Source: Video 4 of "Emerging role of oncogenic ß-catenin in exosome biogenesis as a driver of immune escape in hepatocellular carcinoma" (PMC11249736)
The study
The authors change ß-catenin activity in human liver cancer cell lines, by silencing or by drug treatment, and examine exosome production and release and the interaction of tumour cells with immune cells.

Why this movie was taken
Huh7 cells, which do not carry a ß-catenin mutation, were treated with CHIR99021 (3 µM, 48 h), a GSK3 inhibitor used to mimic ß-catenin activation. The companion Video 3 shows the DMSO control. The caption of Video 4 does not name the cell line; Huh7 is inferred from the text and video order. Cells express CD63-pHluorin (shown in grey), an exosome-marker tetraspanin fused to a pH-sensitive fluorescent protein, used to follow fusion of acidic multivesicular bodies with the plasma membrane. Single panel, live TIRF microscopy at 37 °C, 100x objective, penetration depth set to 100 nm. Recorded for 2 min; the methods give 10 Hz. Fluorescence was bleached with high laser power before acquisition. No scale bar or clock is visible.

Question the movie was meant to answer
Does the CD63-pHluorin signal at the cell surface show multivesicular body fusion events under this treatment and, if so, how many and where?

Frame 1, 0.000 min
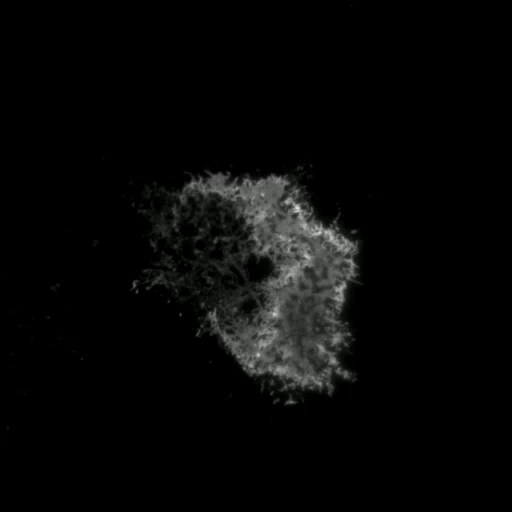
The subject is the basal surface of probably one Huh7 liver cancer cell, though the dimmer region could be a neighbour, after 48 h of GSK3 inhibition. Blocking GSK3 normally spares ß-catenin from degradation, letting it drive transcription; GSK3 has other targets too. CD63 is carried on the intraluminal vesicles and outer membrane of multivesicular bodies. Their acidic lumen quenches pHluorin, so a body should stay dark until it fuses with the plasma membrane, when the lumen neutralises and a spot flashes on within a fraction of a second. It then fades as CD63 spreads or exosomes disperse, or lingers if exosomes stay attached. The movie asks how often and where this happens.

At the start, the cell already carries CD63 at neutral pH across its adherent surface, despite the bleaching. The signal is strongest along one broad side and its ruffled, finger-like margin, and weak in a meshwork with dark gaps, where membrane probably arches beyond the roughly 100 nm evanescent field or holds less CD63. Specks outside the cell may be membrane remnants or deposited vesicles. A few compact bright spots stand out within the sheet, but one frame cannot separate recent fusions from stable clusters or membrane folds.

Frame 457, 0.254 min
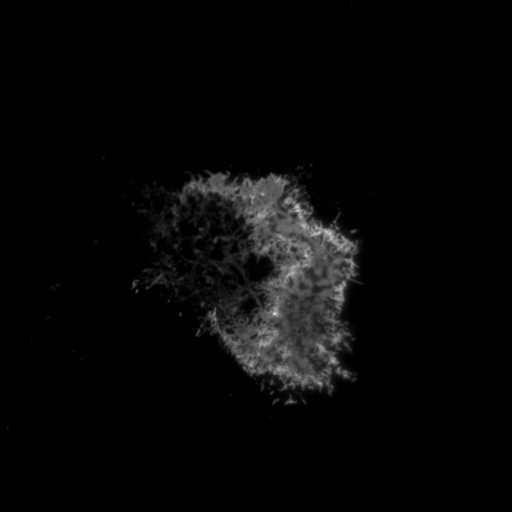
The cell is probably finishing a multivesicular body fusion that opened just before recording. A compact CD63 spot near its lower margin, brightest at the start, loses about half of its excess over the sheet in the first 5 to 7 s, then fades more slowly and still stands out faintly at 15 s. That fits a body whose CD63 partly spreads at once while some exosomes stay held beneath the cell; in HeLa cells CD63-pHluorin fusion signals lasted over 100 s on average (PMC5839777). The onset was not caught, so reacidification after re-uptake, or a neutral vesicle leaving the evanescent field, remains possible.

The spot bordering the dim meshwork and the one in the smooth upper sheet hold their places and brightness, so they are more likely stable CD63 clusters, membrane folds or trapped exosomes. About 11 s in, a crescent of CD63 at the rim of a dim patch near the lower outer margin brightens within 0.2 s and halves over about 7 s. The onset suits fusion, but the surrounding membrane brightens with it, so it is only a possible event.

Meanwhile the meshwork and its dark gaps subtly change shape while the margin stays put, probably because the basal membrane is shifting closer to and farther from the glass.

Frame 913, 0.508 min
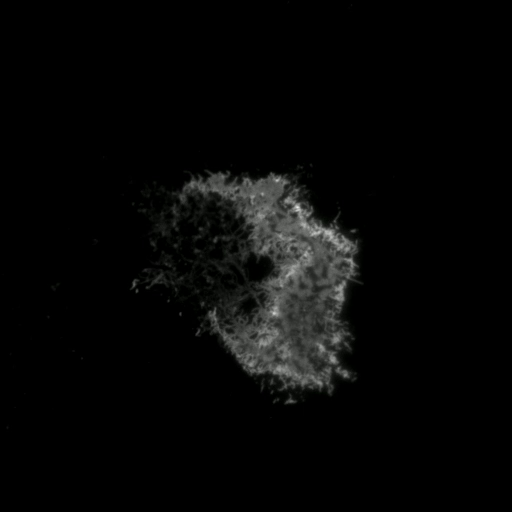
The cell shows no clear new multivesicular body fusion in these 15 s. A small CD63 patch at the upper margin, in the ruffled edge beyond the smooth sheet, brightens near the end, but it climbs over about 3 to 4 s. A lumen neutralising would light up in a fraction of a second, so a membrane ruffle dipping toward the glass explains this better. One faint CD63 flash appears in the lower sheet about 12 s in and halves within about 2 s; it is too close to the background texture to count.

The compact spot near the lower margin, bright at the start, keeps fading slowly and is nearly level with the sheet by the end, as slow loss of held exosomes or re-uptake would produce.

The spot bordering the dim meshwork stays in place and loses only about a tenth of its brightness, little more than bleaching would take, and the one in the smooth upper sheet also persists, so both behave as stable structures. Around the dark gaps, the cell's membrane network keeps remodelling within seconds while its overall outline holds, so local brightening alone is weak evidence of secretion.

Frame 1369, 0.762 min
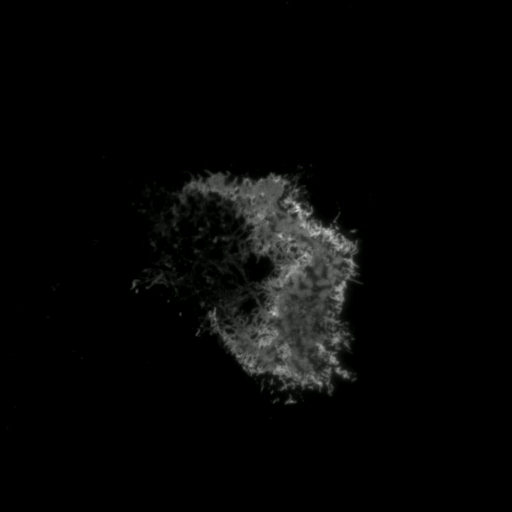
The cell probably fuses one small CD63 compartment with its surface about 7 s into this interval. A compact spot lights up within 0.2 s in the middle of the lower broad sheet, where none was visible before, halves in about 1 s and is almost gone after several seconds. The abrupt onset fits an acidic lumen neutralising as it opens. The quick loss suggests that most of its CD63 spread into the plasma membrane or that its exosomes dispersed, with little held in place. It lies in smooth membrane away from the ruffles, so a fold touching the glass is unlikely.

The CD63 patch in the upper ruffled margin has lost its distinct brightness by the end. Having risen and fallen over seconds, it behaves like a ruffle that approached the glass and lifted away.

The spot bordering the dim meshwork keeps its place and stays bright, and the one in the smooth upper sheet also persists, though weaker. Such persistence favours stable CD63 clusters, folds or retained exosomes.

Within the broad sheet, the basal membrane gradually reshapes its dim patches, probably as small areas lift from or settle onto the glass. The slight overall dimming is probably bleaching and need not mean that CD63 is leaving the surface.

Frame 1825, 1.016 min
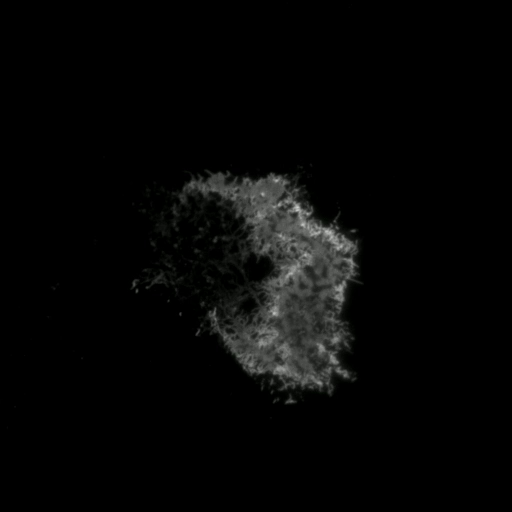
The cell fires its first burst of fusions: three CD63 spots light up within about 2 s, each reaching full brightness within 0.2 s, as a neutralising lumen would. The first, about 2.5 s in, is small, sits where a folded patch meets the broad sheet, and halves in about 1 s.

The strongest follows at about 3 s, beside the dark cleft behind the ruffled margin. Its CD63 roughly doubles the local brightness, stays compact, and halves over about 8 s. The neighbouring ruffle reaches into the cleft only gradually, over about 12 s, so the flash precedes it and a fold touching down is unlikely. A multivesicular body opening there is the best reading.

The third comes at about 4.5 s, at the existing weak spot in the smooth upper sheet, which brightens abruptly in place. About half of the added signal goes in roughly 5 s and the rest stays compact. My earlier reading of this site as simply stable needs revising: a body may fuse at or beside an older CD63 cluster or deposit, and some exosomes may be held there. An existing cluster moving closer to the glass is less likely, given the single abrupt step.

The spot bordering the dim meshwork persists, again arguing for a stable cluster or fold.

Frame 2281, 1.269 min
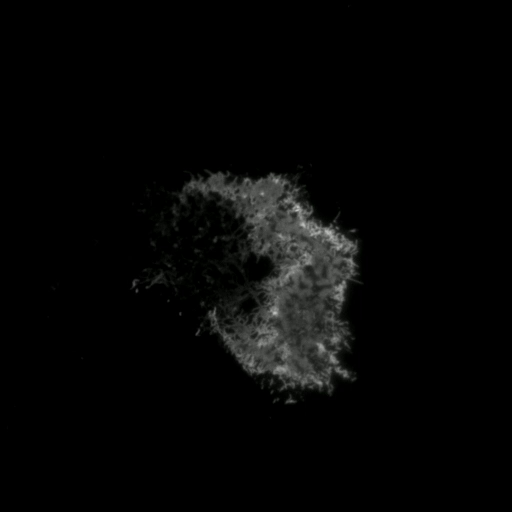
The cell adds one small probable fusion about 12 s into this interval. A compact CD63 spot lights up within 0.2 s in the lower sheet, between the lower margin and a bright folded patch, halves in about 1 s and leaves only a faint remnant. Abrupt onset and quick loss fit a small body opening and its CD63 spreading or its exosomes dispersing.

The three earlier fusion sites are playing out. The spot beside the cleft keeps decaying toward the level of the sheet. The one in the smooth upper sheet stays compact and in place, dimming only gradually about 25 s after its abrupt rise. CD63 free in the plasma membrane would probably have spread sooner, so exosomes held beneath the cell or a confined CD63 patch fit better. Slow re-uptake and bleaching could add to the decline.

The ruffle that had grown into the cleft brightens to a peak over seconds and then withdraws, showing how membrane contact differs from the abrupt flashes. Farther along the ruffled margin, a CD63 patch brightens over 1 to 2 s about 6 s in and weakens again among folds that change shape, so I would not count it.

The spot bordering the dim meshwork persists. Dim patches within the broad sheet shift their edges slightly, probably as the basal membrane keeps adjusting its distance from the glass.

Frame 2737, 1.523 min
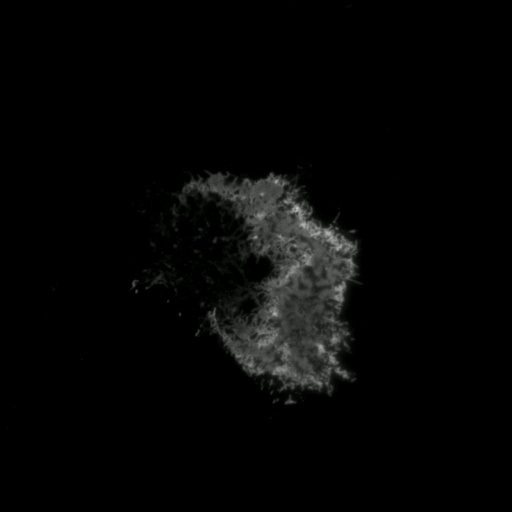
The cell produces a clear candidate multivesicular body fusion about 12 s into this interval. In the outer part of the broad sheet, at the edge of a dim patch, CD63 lights up as a compact spot within about 0.4 s, roughly doubling the local brightness, and is already fading at the end. A body opening there would neutralise its lumen this fast. The site lies in smooth membrane, so a fold is an unlikely cause. Two much fainter flashes in the sheet, about 6.5 and 8.5 s in, halve within 2 s and are too weak to count.

At the sheet's inner edge, where it frays into the meshwork near the largest dark gap, a second compact CD63 spot becomes prominent. It grows from a faint existing spot over roughly 5 to 10 s and does not flash on. Such a slow build-up suits a membrane fold or tubule settling onto the glass, or CD63 gathering, better than a body opening.

The spot in the smooth upper sheet is still compact but fainter about 40 s after its flash, which supports partly retained exosomes or confined CD63.

The patch in the upper ruffled margin is bright again, supporting a ruffle that repeatedly approaches the glass, although a fusion nearby is not excluded.

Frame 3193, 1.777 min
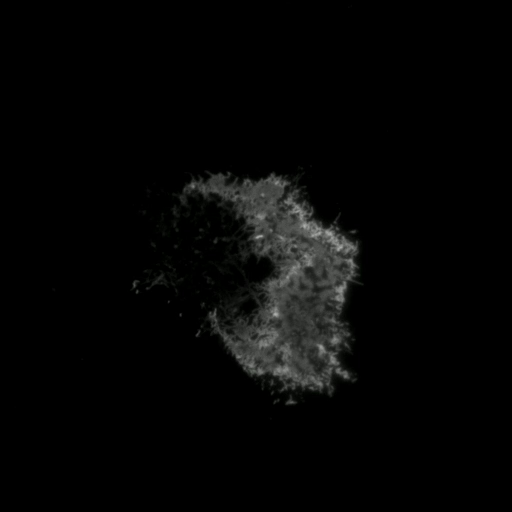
The cell gives one of its two strongest candidate multivesicular body fusions about 1 s into this interval. A compact CD63 spot appears within 0.2 s where the broad sheet begins to fray, a short way in from the largest dark gap. It loses half of its signal in about 5 s and keeps about a third at 10 s as a small, stationary remnant. Abrupt onset followed by decay fits a lumen neutralising as the body opens, then CD63 spreading or exosomes dispersing, with a few perhaps held in place. A linear fold nearby brightens too, but gradually, so a fold touching the glass is a poor match for the flash.

The earlier spot in the outer broad sheet keeps decaying, to about half its peak some 12 s after onset. The one in the smooth upper sheet persists, but by the end it stands out little more than it did before its flash, so most of the CD63 added there has gone.

The spot at the sheet's inner edge keeps brightening and stretches into a streak more than twice its length. That suits a membrane fold or tubule settling against the glass, though elongated retained material is possible.

In the ruffled margin, a patch brightens for a few seconds and fades as the surrounding folds reshape, so I would not count it.

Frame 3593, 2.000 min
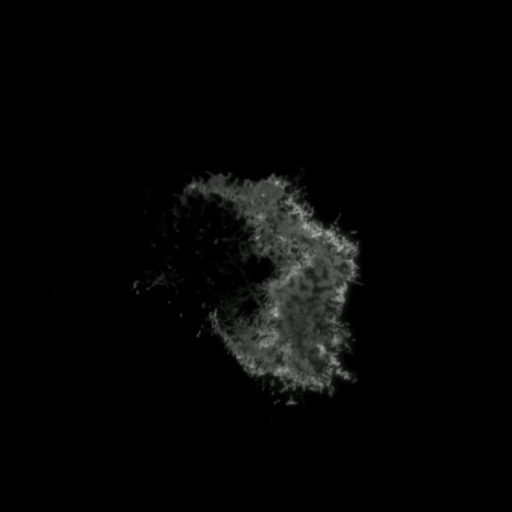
The cell ends the recording without a convincing new multivesicular body fusion. At the sheet's inner edge, the CD63 streak shortens to a compact spot within about 5 s and is dimmer by the end. A membrane fold or tubule partly lifting from the glass would explain this. Its later fading does not make it a fusion, because it built up over several seconds rather than flashing on.

The spot in the smooth upper sheet is still compact about 70 s after its abrupt rise, but it now stands out from the sheet only as much as it did before. What remains is probably the older cluster or deposit, with little left to show of the CD63 added by the flash. The spot bordering the dim meshwork also persists, as a stable structure would.

Overall, the cell offers seven abrupt flashes that fit fusion, all within the bright adherent sheet: four last many seconds and three halve within about a second. A weaker crescent near the lower outer margin and the spot already decaying at the start are possible additions. None appears in the dim meshwork, where weak illumination could hide one. One cell cannot show whether GSK3 inhibition changed the rate.

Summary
Multivesicular bodies carry CD63 on intraluminal vesicles destined to become exosomes. Their acidic lumen quenches pHluorin, so fusion with the plasma membrane should light up a spot abruptly. The spot then fades as CD63 spreads or exosomes disperse, or lingers if exosomes stay attached.

This cell, probably Huh7 under GSK3 inhibition, already holds much neutral-pH CD63 on its basal membrane at 0 min. Against that background, one bright spot near the lower margin loses half of its signal in 5 to 7 s and fades over about half a minute, perhaps a fusion whose onset was missed. Seven spots then flash on within 0.2 to 0.4 s. Three come within 2 s of each other near 0.82 min, the strongest beside the cleft behind the ruffled margin. Four flashes fade over many seconds; three small ones halve in about 1 s. A spot at the inner edge builds up slowly from about 1.4 min and is more likely a fold or tubule. The ruffles and meshwork remodel throughout, while the cell's bright outline holds. The dim region loses most of its signal.

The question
The movie does show CD63 flashes that fit fusion. I count seven: mid lower sheet (0.63 min), where a folded patch meets the broad sheet (0.80), beside the cleft (0.81), smooth upper sheet (0.84), lower sheet above the margin (1.22), outer broad sheet (1.46) and fraying sheet (1.54). Most onsets fall between the frames shown here. A crescent near the lower outer margin (0.18) and the lower-margin spot present at 0.000 are possible additions. All lie in the adherent sheet, spread across it; none is in the ruffles or the dim meshwork.

Ruffles and folds brighten over about 1 to 12 s, so the abrupt onsets argue against membrane contact, but no marker proves exosome release. Fainter flashes may be missed. By one shared criterion, this cell gave 8 abrupt spots (the crescent included) and the DMSO-treated cell of the companion Video 3 gave 42, with about 1.7 times the bright adherent area. Fewer fusions per area, roughly a third, fits reduced exosome release under GSK3 inhibition, but one cell each, with different brightness, cannot establish an effect.

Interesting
1. The spot in the smooth upper sheet is present at 0 min, flashes in place, then returns to about its earlier contrast by the end. A body may have fused at or beside an older deposit or cluster. Confidence is moderate for the flash, low for its relation to the older spot. An acid wash would show whether the CD63 faces outside, and a membrane dye would exclude movement toward the glass.

2. Three of the seven flashes occur within 2 s, two of them close neighbours. This may be chance or a shared trigger; calcium is a guess, since raising it boosts exosome release in other cancer cells (PMC6080937). Confidence is low. Imaging calcium alongside CD63 would test it.

3. The dim meshwork loses about four fifths of its signal while the broad sheet loses about an eighth. Equally bright membrane fades more the farther it lies toward that side, and cell-free specks there fade too, so uneven illumination and bleaching is the likely cause. I am confident of the fading, moderately of the cause. Lower light and a second membrane marker would test it.

4. Dim patches in the broad sheet largely keep their places for 2 min despite shifting edges. They may be raised membrane or adhesions excluding CD63. Confidence is high that they persist, low on cause. Interference reflection imaging with labelled paxillin would distinguish these.

